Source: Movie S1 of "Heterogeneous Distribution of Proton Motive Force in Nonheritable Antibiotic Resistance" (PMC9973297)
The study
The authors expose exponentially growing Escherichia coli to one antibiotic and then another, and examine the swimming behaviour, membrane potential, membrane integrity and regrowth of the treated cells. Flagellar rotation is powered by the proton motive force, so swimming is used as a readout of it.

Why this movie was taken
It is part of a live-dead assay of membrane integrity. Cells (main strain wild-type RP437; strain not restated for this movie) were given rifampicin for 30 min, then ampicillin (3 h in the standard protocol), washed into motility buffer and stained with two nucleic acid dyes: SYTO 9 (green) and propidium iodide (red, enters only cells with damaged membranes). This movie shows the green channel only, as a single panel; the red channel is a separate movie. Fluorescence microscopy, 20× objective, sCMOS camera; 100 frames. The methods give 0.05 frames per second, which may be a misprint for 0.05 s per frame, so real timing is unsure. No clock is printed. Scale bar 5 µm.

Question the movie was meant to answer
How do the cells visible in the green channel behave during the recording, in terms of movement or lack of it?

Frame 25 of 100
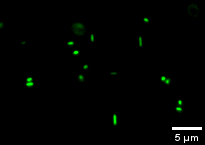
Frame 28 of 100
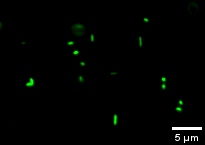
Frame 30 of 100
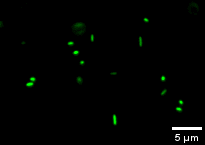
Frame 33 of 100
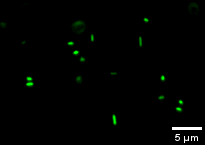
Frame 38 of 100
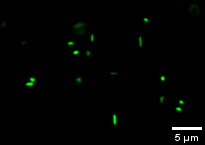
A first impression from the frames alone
A second attached cell may make one slow full circuit, in the same sense as the fast spinner. Seen in frames (by eye): the lower cell of this pair stays put. The upper cell's centre moves to one side (frames 26-37), away from its partner (43-54), to the other side (74-85), and back near its start (94-100), while its tilt changes. This is roughly one closed loop of about 0.2 µm radius, in the same sense as the fast rotation in the angled pair. The notes call it only rocking. Inference: it could be a second flagellum-tethered cell with a weak or heavily loaded motor, about 0.3 turns/s at 0.05 s per frame. That would suggest that 'pinned' cells range from energized to still. Thermal motion on a loose contact could also close one loop by chance.

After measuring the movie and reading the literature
One attached bacterium slowly completes a single loop
One of the attached bacteria in this movie swept slowly once around its anchor, in the same direction as a nearby fast-spinning cell, but a single irregular loop with pauses cannot tell a weak flagellar motor from random thermal jostling.

The tests that would settle the cause, a longer recording and a protonophore, do not exist for this movie. What follows supports a loop in one cell, not a mechanism.

Rotating flagella turn a bacterium's body when it is stuck to glass, so rotation of attached cells reports energy. The first reader saw one cell of a pair make a slow loop and asked if it was a second, weaker rotator.

The loop is real in 1 of 13 attached objects tracked; a second, the fast spinner, makes several turns; the other 11 make none. The lower cell of the pair stays within 0.05-0.07 pixel, while the upper winds 351 degrees counter-clockwise on screen around a ring of radius 1.17 pixels. Its long axis is roughly radial, as for a rod pivoting near one end, though that match is modest and fails in the last ten frames. The spinner turns in the same net sense, with brief reversals, and stops.

The motion is uneven: two advances (frames 21-47 and 67-100) and two standstills. Steps are uncorrelated. If the jitter is thermal, drift over diffusion implies about 10 pN nm, against 250 for one motor unit at stall. But the same measure underestimates the known rotators, so it cannot exclude a motor.

Results also count against chance. Random-walk nulls give winding this large in about 0.3-5% of trials by sign flipping and 2-13% for a simulated end-pivoted Brownian rod; requiring an equally clean ring lowers the latter to 0.1-1.1%. These thresholds were set after looking and this cell was chosen from about four mobile attached ones. A looser tether reaches the winding in 12-31% of runs but never so cleanly. Steps do not follow other cells', although a free cell comes within about 3 um during the first advance. I put thermal pivoting at about 50% and a weak or interrupted motor at about 40%.

No clear slow loop was found in 3 other movies by automatic search: 0 of 6 cells in S2; S3 has two multi-turn rotators; S4 has none that is clean.

The source already reports that about 45% of motile treated cells rotate while attached and may lack flagellar power. None of Figs 1-4 or S1-S5 plots rotation. Brownian motion of adhering bacteria and of unpowered motors is known, as are slowing and pausing of stressed tethered cells. What is left is one unmeasured slow cell, ordinary under either explanation.

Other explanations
(1) Weak, intermittent or heavily loaded flagellar motor (about 40%). For: winding z 2.4-2.8; thermal simulations rarely reproduce it; same sense as the spinner; green channel; the paper reports attached rotators in this population. Against: one loop, no net advance in 40 of 100 frames, no step correlation (spinner 0.41 in frames 1-43), implied torque far below one stator. The frames 21-47 ratio of 5.6+-1.7 was picked after looking. (2) Isotropic soft tether, rocking with no pivot (about 4%): winding is common (12-31%) but 0 of 4,500 simulated paths passed the clean-ring cut. Body axis was not simulated. (3) Flow, neighbours or passing cells (about 5%): steps do not follow the rod, spinner or two fixed cells (correlations -0.15 to 0.17). Against dismissal: the first advance (frames 21-47) coincides with a free cell approaching to 17-18 px (about 3 um by the bar) in frames 34-42; the second advance has no such visitor at that place in the supplied frames. The -0.33/-0.20 correlation with the partner is expected in sign from subtracting its position and from overlap in the joint fit, though contact is not excluded. (4) Drift, focus, saturation or fit artefact (<1%): partner steady; about 4 saturated pixels in frame 1.

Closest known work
PMC9973297 (source, opened): nearest; adhered rotating cells as a class in this very population and heterogeneous PMF. Differs: no rotation speeds. Left as new: only that 1 attached cell advances slowly, about one turn in 100 frames, cause unknown. PMC5491521 (opened, passages): confined Brownian motion of adhering bacteria on reversible tethers, residence for up to seconds; cocci, nanometre amplitudes. PMC9426426 (opened, passages): without PMF and stators the hook-attached bead undergoes rotational Brownian motion; 250 pN nm per stator. PMC10381017 (opened, passages): tethered E. coli slow and pause more under silver; other agent. PMC8062133, PMC8076557 (abstracts only): stator number and ion motive force set motor output.

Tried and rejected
Moment winding about the mean position: meaningless turn counts for pinned cells, because noise circles a point; replaced by ring fit with cleanness cuts. Body angle alone: ambiguous. Rounded cell: disturbed before frame 36 by a free cell, then an arc with net -87 deg and no loop; long rod: rocks along an arc, net 11 deg. Ring fits to barely moving cells can give large false radii. Torque from fluctuations as a decisive test: rejected, underestimates known rotators. My first statement that the body axis would not follow in a soft tether was untested and is withdrawn.

